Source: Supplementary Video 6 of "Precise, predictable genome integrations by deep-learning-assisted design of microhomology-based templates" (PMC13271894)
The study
The authors design short microhomology tandem-repeat arms for CRISPR–Cas9 donor DNA, using repair predictions from a deep learning model, and test them for inserting DNA in human cells, Xenopus tropicalis embryos and mouse brain. One application is adding a fluorescent tag to a protein made from its own gene.

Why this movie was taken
It belongs to the protein-tagging tests in living Xenopus tropicalis. The acta2 gene (smooth muscle actin) was targeted in its last intron with a cassette that fuses Acta2 to the fluorescent protein mBaoJin plus ALFA and FLAG tags. The animal is an injected F0 founder, so not every cell need carry the tag. The caption gives the subject as intestinal smooth muscle cells. Single greyscale panel; the signal is presumably Acta2–mBaoJin. Related tadpoles were filmed at stage 45 under MS-222 anaesthesia; the stage and microscope for this movie are not stated. 100 frames, printed clock 0.0 to 65.3 s, about 0.66 s apart. Scale bar 15 µm.

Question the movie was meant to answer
Where is the tagged Acta2 signal in the living intestinal tissue, and does it change or move over about a minute?

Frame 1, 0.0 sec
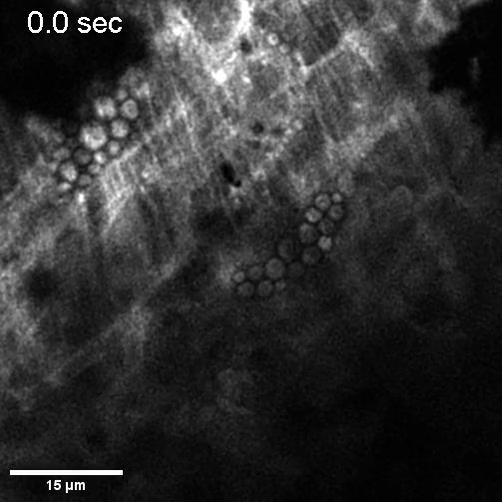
This is the gut wall of a living tadpole, where thin smooth muscle cells squeeze and shorten the intestinal tube. In vertebrate gut generally, circular and longitudinal muscle lie in crossed layers; calcium activates myosin, which pulls on actin filaments containing Acta2, and pacemaker cells and enteric neurons pattern the resulting contractions. Because the tag was inserted at the acta2 gene itself, the cell's own regulation should set how much tagged actin is made. The minute of filming tests whether that actin sits in the contractile filaments and whether the muscle moves or remodels.

At the start, the signal forms fine, closely spaced parallel fibres, crossed by broader oblique bands. This fits Acta2 built into filament bundles, with the two directions possibly representing the two muscle layers. The signal fades across the lower wall, through mosaic editing, weaker expression or the curved gut leaving the focal plane; one frame cannot separate these.

Two clusters of round bodies, roughly 1–3.5 µm across, interrupt the fibres. They are probably yolk platelets, lipid droplets or vacuoles, and their glow may be autofluorescence rather than Acta2. The small, very dark inclusion could be pigment. Whether the muscle is relaxed or contracting cannot be judged yet.

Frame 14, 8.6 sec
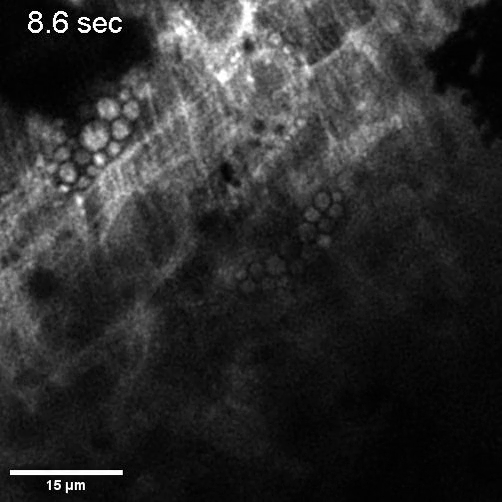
The muscle holds its length, and its Acta2 scaffold stays in place. The parallel fibres keep their spacing and direction, and landmarks on either side of them, the two clusters of round bodies and the dark inclusion, shift by only about half a micrometre or less, with no sustained drawing together. A contraction wave crossing this patch should have moved them much further; MS-222, if used here, might contribute to the quiet.

The wall does rock, faintly but regularly. The whole patch slides sideways by roughly 0.3 µm and back, and one side of the wall brightens and dims, on nearly alternate frames, so the visible cycle lasts about 1.5 s. The swing fades and recovers every few seconds, as happens when a steady beat is sampled too slowly. A heartbeat of about two per second, tugging the gut through focus, would look like this, though breathing movements or the microscope could too. Such quick reversal argues against filaments disassembling and regrowing.

The lower cluster and nearby bands end a little fainter while the upper cluster stays bright, so a slight change in depth explains this better than uniform bleaching or Acta2 loss.

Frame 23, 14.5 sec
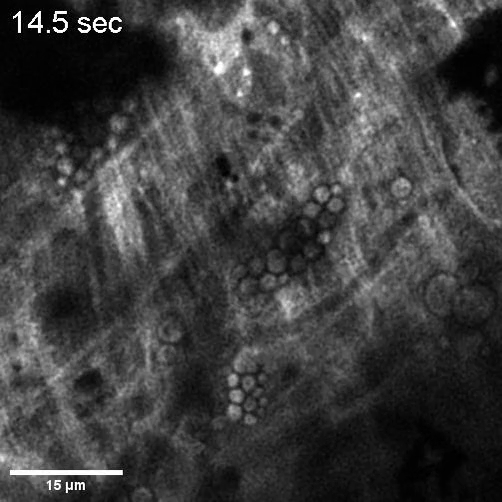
The wall sits almost still until 13.2 s, then within about 1.3 s a different depth of the muscle comes into focus. The upper cluster of round bodies drops out of focus, while the faint lower wall fills with crossed Acta2 fibres, a third cluster and larger, dimmer rounded bodies. New actin could not be made or assembled so fast, so these filaments were already there. Missing tag in unedited cells is therefore not needed to explain most of the dim lower wall; depth does.

The dark inclusion, lower cluster and upper bright spot all shift the same way by only about 1 µm and keep nearly the same spacing, so this patch shows little in-plane shortening. Contraction elsewhere in the gut or a body twitch could have lifted or tilted it, but refocusing by the operator would look similar. The broad bright bundle below the upper cluster is probably another muscle strand at this depth, though local bunching of filaments is possible.

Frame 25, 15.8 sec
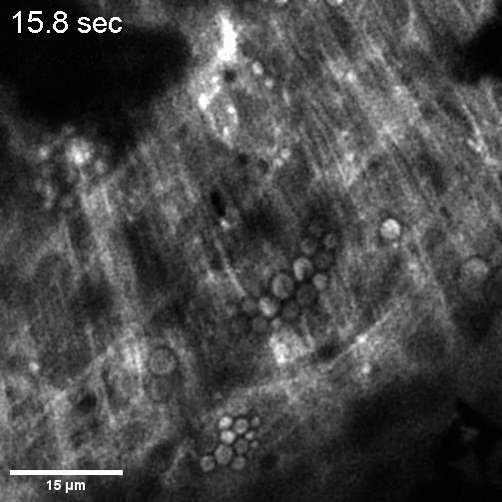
The gut wall is now on the move, carrying its Acta2 scaffold along with it. Up to 15.2 s the tissue mainly changes depth: the lower cluster blurs and other strands brighten beside it. Over the next 0.66 s the dark inclusion, the isolated round body and the third cluster all slide the same way by about 5–6 µm, roughly 8 µm/s, and the lower cluster sharpens again.

This sideways travel means refocusing alone, which I offered last time, cannot explain the disturbance. Muscle contracting elsewhere in the gut probably pulls this patch, but a body twitch or stage movement remains possible. Local shortening is not evident: the upper bright spots and third cluster move apart by at most about 3% and then largely return, a difference that tilt or motion during scanning could produce.

The crossed fibres survive the ride. The broad bright bundle dims as depth changes, favouring a strand leaving focus over lasting filament bunching.

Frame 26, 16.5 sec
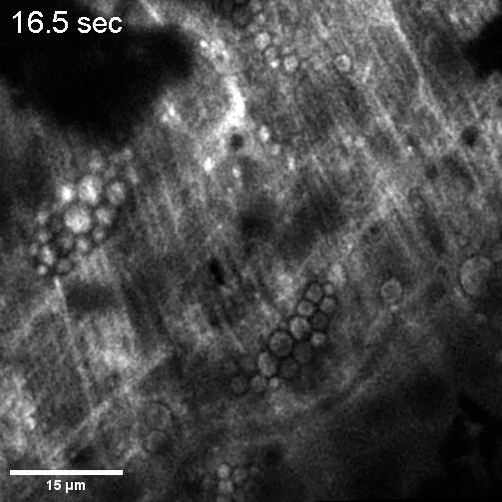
The gut wall is still being carried, now faster: the dark inclusion, isolated round body and lower cluster all slide toward the third cluster by about 8–9 µm in 0.66 s, roughly 12–14 µm/s. The third cluster moves only about 6.5 µm, bringing the dark inclusion some 9% closer to it. This is the first hint that the patch itself is shortening, in a direction not far from its parallel Acta2 fibres, as muscle contraction would do. However, tissue slowing during the line-by-line scan, or tilting, would give the same gradient.

The dark gaps at the edges of the tissue hardly move, and a large round body at one side appears to stay nearly in place. That argues against stage drift and for muscle sliding past other tissue, if it is the same body.

Depth changes too: a cluster beside the large gap snaps into focus, while the bright patch next to the lower cluster fades. Fibres remain visible, with no sign of filament breakdown.

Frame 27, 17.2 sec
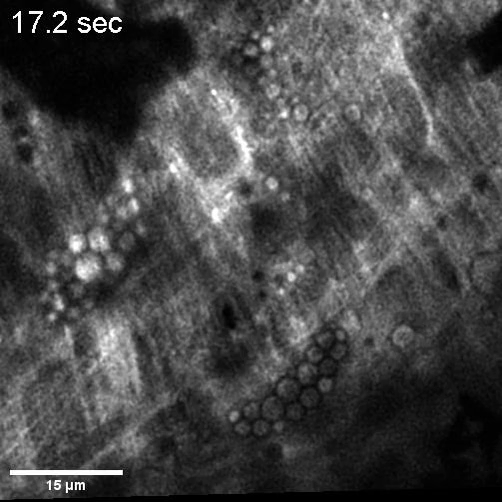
The gut wall is still being carried the same way but is slowing: the dark inclusion, the isolated round body, and the packed cluster nearest them travel about 6 µm in 0.66 s, roughly 9–10 µm/s. Landmarks higher in the wall travel nearly 7 µm, so spacings along the motion close by about 1–4%, and up to 7% for one bright spot. That keeps local shortening possible, but tissue slowing while it is scanned could produce most of this gradient, which weakens the earlier hint. The packed cluster keeps its shape, so the movement remains mainly passive carriage, probably pulled by muscle contracting elsewhere.

The large dark gaps again stay put while round bodies and Acta2-bright strands emerge from beneath their edges. They may be overlying pigment cells shading the gut rather than holes in muscle, though a slanted blank border suggests the images were aligned afterwards. Acta2 fibres persist; the bright strands framing a dim oval are probably newly exposed.

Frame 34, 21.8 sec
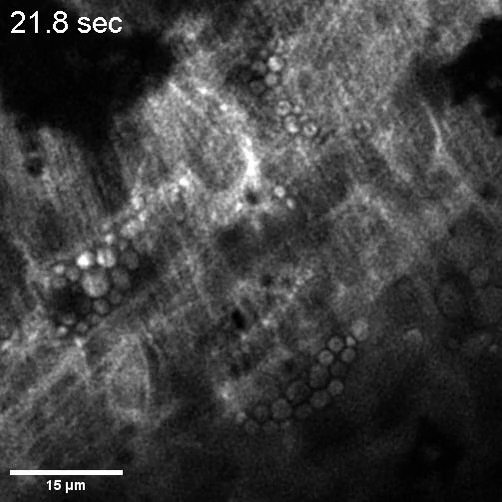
The gut wall overshoots, springs partly back and comes to rest in its new position. The dark inclusion and packed cluster move about 2 µm further by 17.8 s and then ease back. Measured against the overlying dark gaps, the more reliable reference because the blank edge at 17–19 s shows the frames were realigned, the muscle reaches about 21 µm from where it began and recoils about 3–4 µm by 21.8 s, leaving it some 18 µm out. That partial recoil fits elastic tissue held by a sustained pull, such as contraction elsewhere in the gut, or settling after a body movement.

The topmost round bodies end about 5–6% closer to the dark inclusion, mostly within the first 0.66 s, and the patch is still a few percent shorter along its steeper fibres than before the move. Local shortening could do this, but the loss of scan-induced stretching as the wall slowed, or tilt, could contribute, so the case for it stays weak.

The wall also passes through focus: the left cluster dims by 18.5 s and brightens again by 20.5 s. Parallel Acta2 fibres persist throughout, and can be traced within the bright-edged oval. Its rim dims and returns, so those bright edges are probably dense or folded muscle borders rather than newly assembled actin.

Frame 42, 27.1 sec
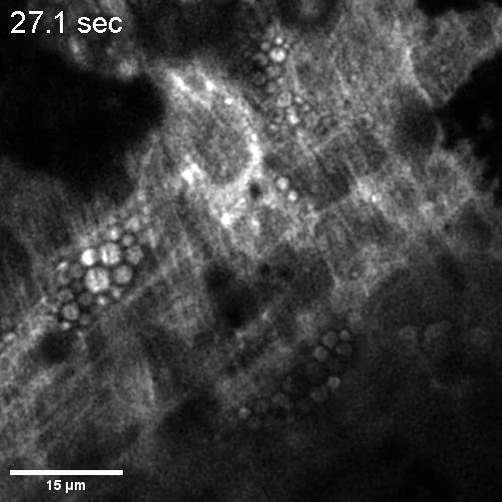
The muscle and the layer over it start sliding back into register while focus passes into another depth. The round bodies beside the oval, the left cluster and the packed cluster move only about 0.5–1.5 µm, and the span from the topmost bodies to the packed cluster changes by roughly 1%, so further local shortening is not evident. The packed cluster fades as the left cluster sharpens, consistent with tilt.

From about 24 s, both large dark gaps advance roughly 5–6 µm over the Acta2 fibres, and a dark oval beside the right gap travels with them. They move the same way the muscle was carried earlier, so the offset between the two layers falls from about 18 to 11 µm. This supports an overlying, light-blocking layer, perhaps pigment cells, that can slide on the gut. Because the frames were realigned, only the relative slide is certain: the sheet may be following the muscle, or the muscle may be relaxing back beneath a sheet that stays put.

The oval's lower tip brightens by 24.4 s and its rim sharpens, probably through refocusing of existing Acta2; local bunching remains possible. Crossed fibres persist where the muscle is uncovered.

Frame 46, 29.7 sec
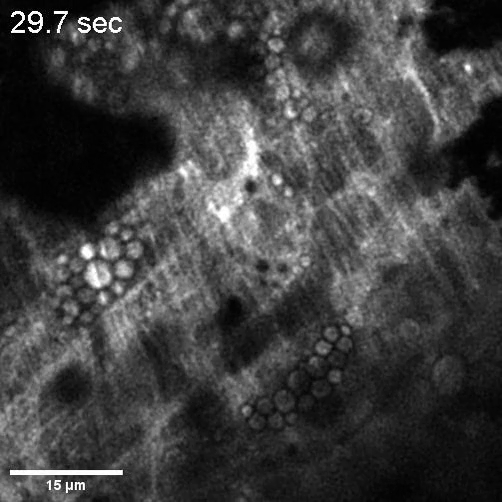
The muscle holds its position and length while a neighbouring layer keeps sliding past it. The three clusters of round bodies shift only about 1 µm, and the span from the topmost bodies to the packed cluster changes by no more than about 2%, slightly longer if anything. Local contraction is therefore not evident.

Meanwhile the large dark gaps travel roughly 4–5 µm. The dark oval below the left cluster, a shadowed round body near the top and a large dim body beyond the packed cluster move similarly, at about 2 µm/s. Such shared motion suggests a connected sheet, perhaps body-wall or mesothelial tissue carrying pigment cells; the dark ovals could be nuclei. A bright strand beside the right gap also moves, so this layer is not purely light-blocking, and the large dim bodies I earlier placed in the gut wall probably belong to it.

The packed cluster sharpens by 28.4 s and parallel Acta2 fibres become clearer as the bright oval's upper rim fades, which fits changing depth better than actin turnover.

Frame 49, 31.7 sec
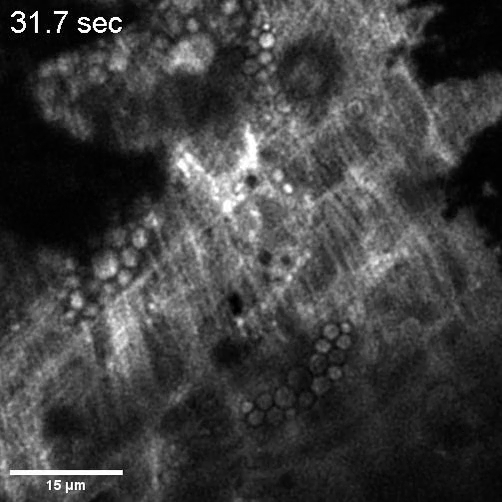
The muscle comes more fully into focus, and the overlying sheet completes its slide back into register with it. Most muscle landmarks shift by only 0.4–1.5 µm, while the dark gaps, the bright strand beside the right gap and the two dark ovals move about 3–6 µm, and the left gap covers part of the left cluster. By 31.7 s the dark inclusion lies within about 2 µm of its starting position relative to the gaps. The roughly 20 µm offset made in about 2 s has thus been undone in about 8 s. A fast pull followed by a slow return would suit contraction and relaxation of nearby gut muscle, or tissue tethers recoiling, although neither is seen directly.

The patch does not shorten here; if anything it lengthens by about 2–4% along its steeper fibres, undoing the slight shortening left by the carriage. Tilt could supply part of that.

Crossed Acta2 fibres sharpen around the central oval and below the left cluster, and a second bright arm completes a V at the oval's top. The ends of that arm do not draw together, so existing filaments entering focus, perhaps at a fold or muscle-cell border, explain it better than contractile bunching or new assembly.

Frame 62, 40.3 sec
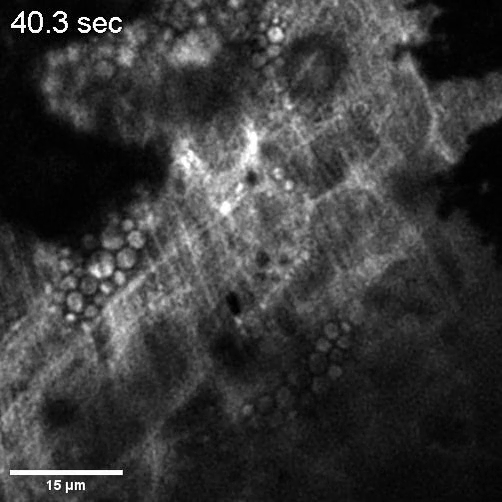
The gut wall now rests, and the sheet over it has stopped too. Muscle landmarks such as the dark inclusion, paired bright spots and packed cluster shift only about 0.2–0.6 µm. The dark gaps and their two dark ovals, which were sliding at about 2 µm/s, move roughly 1–1.5 µm in 8.6 s. Whatever pulled the sheet has therefore ended or reached balance. The left and packed clusters lie about 2% further apart, so shortening along that line is not evident, though an isometric or steady contraction would not show.

What changes is depth. Parallel Acta2 fibres in the central wall look crisp until about 35.6 s, then soften as the left cluster resolves into many distinct bodies and the packed cluster fades. These opposite changes argue against bleaching alone and fit a slow tilt or sag. The V at the oval loses its filled-in glare while its arms stay in place, supporting a fixed fold or cell border over contractile bunching. Acta2 fibres and the crossing bands keep their layout, with no visible remodelling.

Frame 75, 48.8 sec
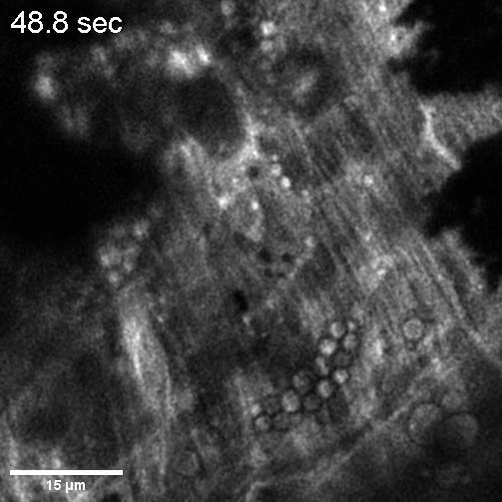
The gut wall rests until about 45 s, then is stretched and tilts through focus, slowly at first and abruptly after 47.5 s. The dark gaps advance about 2 µm between 45.5 and 46.9 s while the left cluster shifts about 2 µm the other way, so the sheet and muscle slip past each other again, briefly. Within the next 1.3 s the dim right wall fills with long parallel Acta2 fibres, an oblique crossing strand and large round bodies, while the packed cluster sharpens and the left wall dims. Such opposite changes fit a tilting sheet; the fibres appear too fast for new synthesis and so were already there.

Over 45.5–48.8 s the patch lengthens about 5–7% along its steeper fibres and narrows about 4–5% across them. Tilt alone should not narrow one direction while lengthening the other, so real stretching is likely, perhaps pulled by muscle contracting beyond this view, much as around 14 s, just before it was carried away. Two episodes do not establish a rhythm.

The bright, spindle-like strand below the left cluster is probably the edge of a muscle cell or fold now cut at another depth; bunching by contraction remains possible.

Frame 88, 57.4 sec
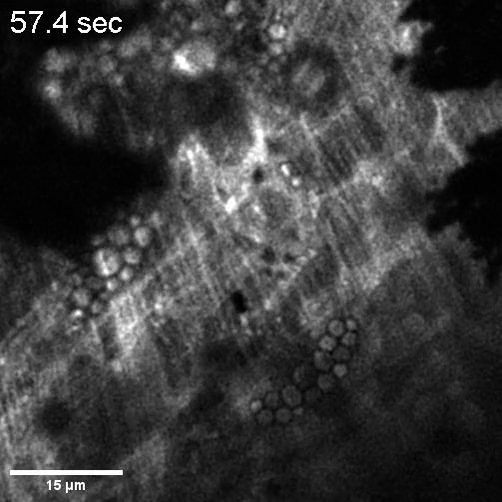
The gut wall rocks back through focus and regains its earlier length: the tilt that came on within about 1.3 s holds until roughly 51.5 s, then unwinds over about 4–5 s. The right wall's Acta2 fibres and large round bodies fade, while the left cluster resolves and crossed fibres return around it, much as in the 40 s view. Such opposite changes again point to depth rather than bleaching or actin turnover.

As the tilt unwinds, the patch shortens by about 4% along its steeper fibres and widens about 2% across them, returning close to its length before 45 s. Fast stretch and slow return would suit contraction followed by relaxation elsewhere in the gut, or a twitch with viscoelastic recovery; neither source is visible. The earlier slide under the overlying sheet also reversed slowly.

The dark inclusion and nearest packed bodies barely move, while the paired bright spots shift about 1.3 µm sideways, which adds slight shear. The long spindle below the left cluster gives way to shorter, cross-hatched bands, favouring a muscle edge cut at changing depth over contractile bunching.

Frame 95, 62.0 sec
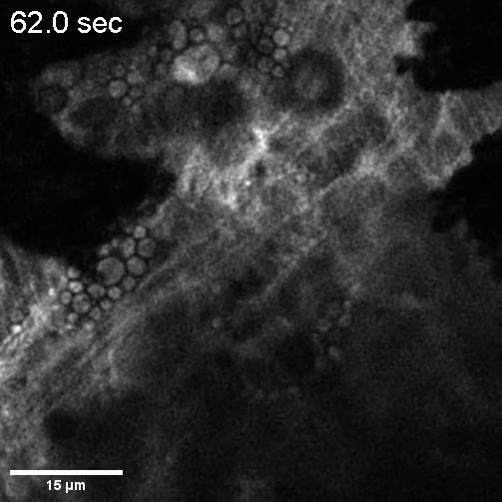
The gut wall rests until 59.4 s, then draws together quickly and tilts through focus, the opposite way to the 47–49 s episode. By 62.0 s the patch is about 9% shorter along its steeper Acta2 fibres and about 2–3% wider across them, most of it within the first 1.3 s. The dark inclusion and packed cluster move 1.5–2.5 µm toward the V while the topmost bodies move about 1 µm to meet them; the large dark gaps stay nearly put. Shortening along one fibre direction with slight widening across it is what contraction of that muscle set should produce, and this is the clearest sign of it so far. Tilt alone would need a steep angle, spreading these landmarks over many micrometres of depth, but tilt or layers shearing could add to it, and no calcium or force signal reports the cause.

Depth changes at the same time: the packed cluster fades, the left cluster resolves into crisply outlined bodies and the right wall dims. Steep fibres disappear from the central wall but appear beyond the left cluster, while long fibres running obliquely along the wall emerge beside it. This strengthens the idea of crossed muscle layers at different depths, though which is circular or longitudinal remains unknown. The switch is too fast and too coordinated to be filament remodelling.

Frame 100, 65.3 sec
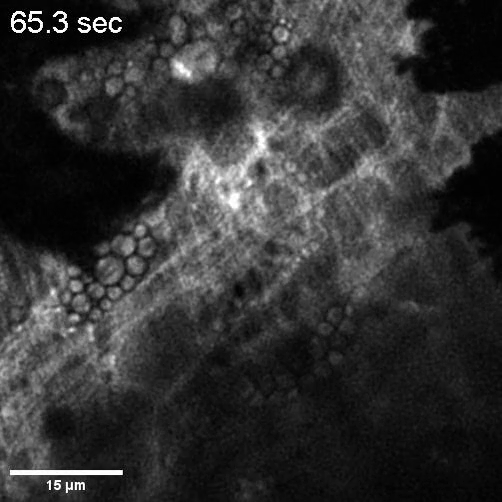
The gut wall eases back toward its earlier depth and lengthens a little, and the movie ends with its Acta2 scaffold intact. From about 64 s the dark inclusion regains a sharp outline, packed-cluster bodies reappear faintly, and steep fibres return across the dim oval while those beyond the left cluster fade. The patch regains about 3% of its length along the steeper fibres without narrowing, so roughly 5–7% of the shortening that began at 59.4 s remains. That suits partial relaxation, although tilt changing at the same time could contribute.

The V brightens with the surrounding wall while its arms stay in place, which favours refocusing over contractile bunching. Beads about 1 µm apart, present along the same oblique band since the first frame, show again; they may be steep bundles meeting a cell border or dense bodies, where smooth muscle generally anchors actin.

Over the minute, tagged Acta2 marks crossed, persistent fibres that were carried, tilted, stretched and probably shortened, but not visibly rebuilt. That fits incorporation into contractile bundles.

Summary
Smooth muscle of the gut wall shortens, as known from other work, when calcium-activated myosin pulls on actin filaments that include Acta2. Here the Acta2 signal forms fine parallel fibres crossed by oblique bands, probably two muscle layers at different depths. The tissue mostly rests until 13.2 s, rocking faintly at what is probably the heartbeat, then tilts through focus. Between about 15 and 17.8 s the muscle is carried roughly 20 µm, at up to about 14 µm/s, beneath a partly light-blocking sheet, and recoils by 3–4 µm. From about 24 to 32 s the offset between sheet and muscle closes to about 2 µm, at about 2 µm/s. From 45.5 s the wall stretches about 5–7% along its steeper fibres while narrowing across them, then recovers. From 59.4 s it shortens about 9% along the same direction within about 2.6 s and has regained about 3% by the end. Contraction in or beyond this patch probably drives these events, but body twitches or handling remain possible. The fibres persist throughout, and their appearances and disappearances fit changing depth better than assembly or loss.

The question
The movie answers this partly. Location is fairly clear: the signal lies mainly in fine fibres and crossing bands, seen at 0.0, 16.5, 48.8 and 65.3 s, as expected for Acta2 in contractile bundles. Without an untagged control, the glow of the round bodies and diffuse haze cannot be assigned to the tag. Movement is clear: the labelled tissue is carried, tilted, stretched and shortened. Because the frames were realigned, absolute travel is uncertain, while motion between layers is reliable. Filament remodelling is not evident, but slow turnover within stable bundles would be invisible, and depth changes prevent brightness measurements. Local contraction is likely near 60 s: landmarks across the patch close along one fibre direction and spread slightly across it, whereas resting stretches change by 1% or less. Tilt or shear could account for part of it, and nothing here reports calcium or force.

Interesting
First, the sheet and muscle slide some 20 µm past each other in about 2 s and return to register in about 8 s. The sheet could be pigmented mesothelium or body wall. Either it follows the muscle or the muscle relaxes back beneath it; the realigned frames cannot say. I am sure of the relative slide, unsure of identity and driver. Unaligned recordings, transmitted light, a mesothelial marker and fast volume imaging would test it.

Second, the patch stretches near 46–49 s and shortens near 60 s along the same direction, close to the steeper fibres. This could be pulling by neighbouring muscle, then local contraction. My confidence in the deformation is fairly high, in its cause moderate. A calcium sensor in the same cells would test it.

Third, clusters of round bodies keep their packing through all this, implying firm confinement, and a beaded oblique row, spaced about 1 µm, persists beside the dark inclusion. The bodies may be yolk platelets, lipid droplets or vacuoles; the beads may be dense bodies or bundles meeting a cell border. Both identities are guesses. Lipid dye, untagged siblings and alpha-actinin co-labelling would test them.

